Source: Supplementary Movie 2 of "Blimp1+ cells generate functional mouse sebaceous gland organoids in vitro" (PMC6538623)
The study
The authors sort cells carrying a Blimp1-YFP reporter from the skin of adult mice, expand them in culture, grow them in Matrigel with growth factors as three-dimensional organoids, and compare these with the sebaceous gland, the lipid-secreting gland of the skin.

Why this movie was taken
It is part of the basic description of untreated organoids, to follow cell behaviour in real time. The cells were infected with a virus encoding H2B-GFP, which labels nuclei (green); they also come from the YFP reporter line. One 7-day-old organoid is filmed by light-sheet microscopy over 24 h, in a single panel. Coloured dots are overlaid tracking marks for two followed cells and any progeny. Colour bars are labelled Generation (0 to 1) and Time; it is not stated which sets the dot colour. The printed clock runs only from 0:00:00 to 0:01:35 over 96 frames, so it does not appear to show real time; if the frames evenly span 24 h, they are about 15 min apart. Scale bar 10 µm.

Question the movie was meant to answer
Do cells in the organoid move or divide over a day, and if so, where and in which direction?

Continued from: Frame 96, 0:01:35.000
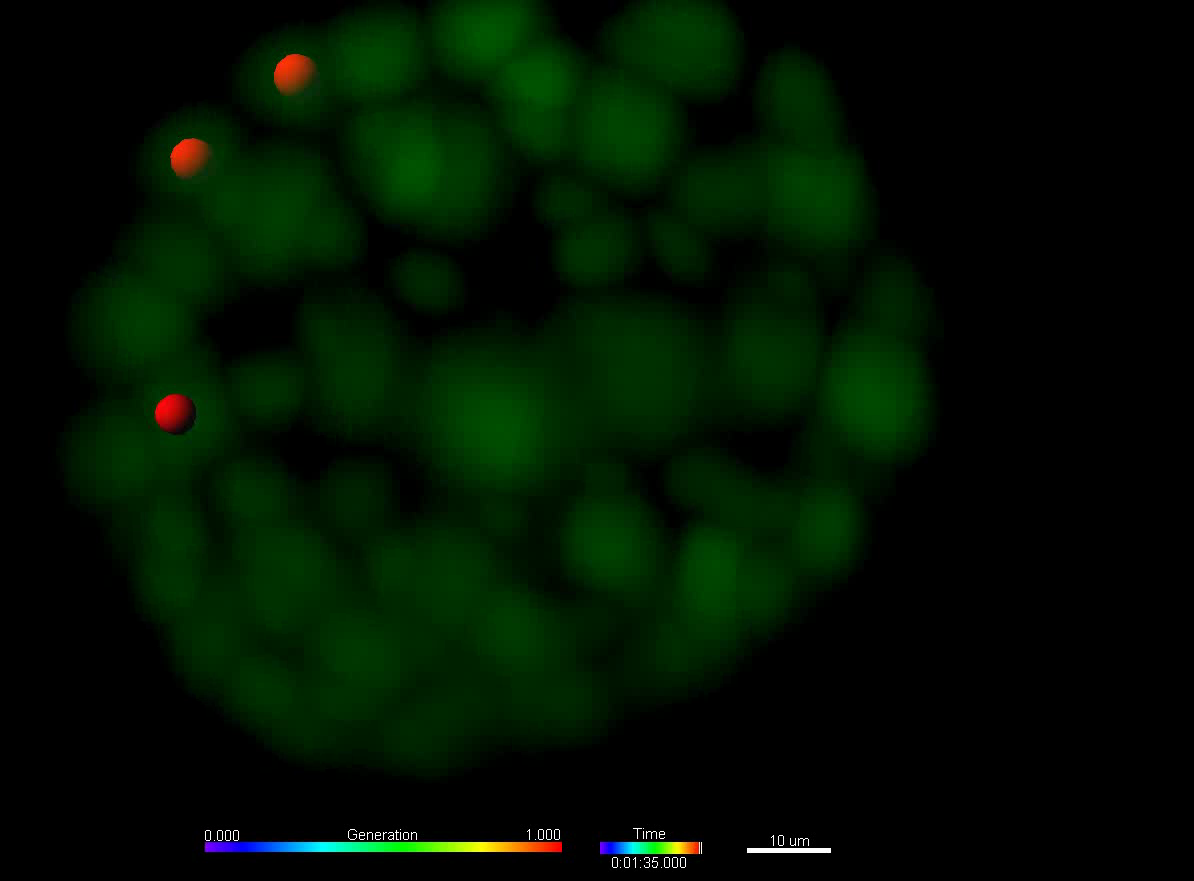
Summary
This organoid is a multilayered epithelial ball in which cells divide at the outer layer while the tissue around them keeps deforming. In the sebaceous gland, basal cells against the basement membrane divide, and differentiating progeny leave it, move inward, fill with lipid and burst (PMC12034822); Matrigel probably supplies comparable basal cues.

Until clock 0:00:35, both followed rim cells stay single while rim groups creep by a few µm and the far flank changes fastest. The lower cell forms a metaphase plate at 0:00:35 and has divided obliquely by 0:00:36 (about 9 h, if frames evenly span the day). Its daughters start 19 µm apart, close to about 11 µm, and the inner one shifts into the second row by 0:01:06 before returning toward the rim. The upper cell forms a plate at 0:01:11 and has divided by 0:01:12 (about 18 h); its daughters align along the surface. Its bright rim neighbour probably divides at 0:01:13–0:01:14. The organoid's projected area grows by about a third by then, through growth, spreading or both. Dark spaces in the core look wider late on. One lower track ends at 0:01:25–0:01:26, its fate unknown.

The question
The movie answers this partly. Cells do divide: both followed outer-layer cells show a bar of condensed chromatin about 9 by 4.5 µm, then two sets on either side of it one step later. The marks agree with this but are not the only evidence. Cells also move, but much of the apparent motion is a shift of the whole organoid of about 1 µm per step; the tracked cells' own movement is mostly 1–3 µm per interval. In-plane rotation is only about 3° overall, although rolling out of plane cannot be excluded.

Direction is less clear. One daughter sits beneath a rim nucleus at 0:01:06, yet it ends just inside the rim at 0:01:35; the upper pair stays at the surface. The probable third division would leave one daughter beneath the outer row, but it is untracked. Sustained movement into the core is not shown. These few families cannot establish that division is restricted to the periphery; a plate-like bar in the interior at 0:00:03 remains unresolved.

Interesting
First, newborn sisters draw back together: the lower pair from 19 to 11 µm, the upper from 22 to about 18 µm and later 16 µm, as its axis turns from about 40° to along the rim within an hour. In embryonic mouse epidermis, oblique divisions correct on the same timescale, with basement-membrane contact predicting a planar outcome (PMC6959978). I am fairly sure of the movement, unsure of the cause. Membrane and basement-membrane labels, with E-cadherin or integrin blocking, would test it.

Second, cells grown from the Blimp1 reporter population divide here, whereas in adult skin at steady state BLIMP1-expressing cells were reported not to divide (PMC4223714). Culture may restart division, or dividing cells may have lost Blimp1. The movie does not show current Blimp1 expression; filming the reporter separately from H2B-GFP would separate these.

Third, the dark spaces in the core could be lipid-rich cytoplasm, a lumen or places where cells lysed, though dimming exaggerates them. The fixed organoid in Supplementary Movie 1 has small, crowded rim cells around large, sparse inner cells, so enlarged cytoplasm is plausible. Confidence is low; live lipid, membrane and death dyes would separate these. The far flank's fast-changing nuclei may likewise reflect motility, cell loss or uneven imaging; full-volume tracking at 2–5 min intervals would decide.

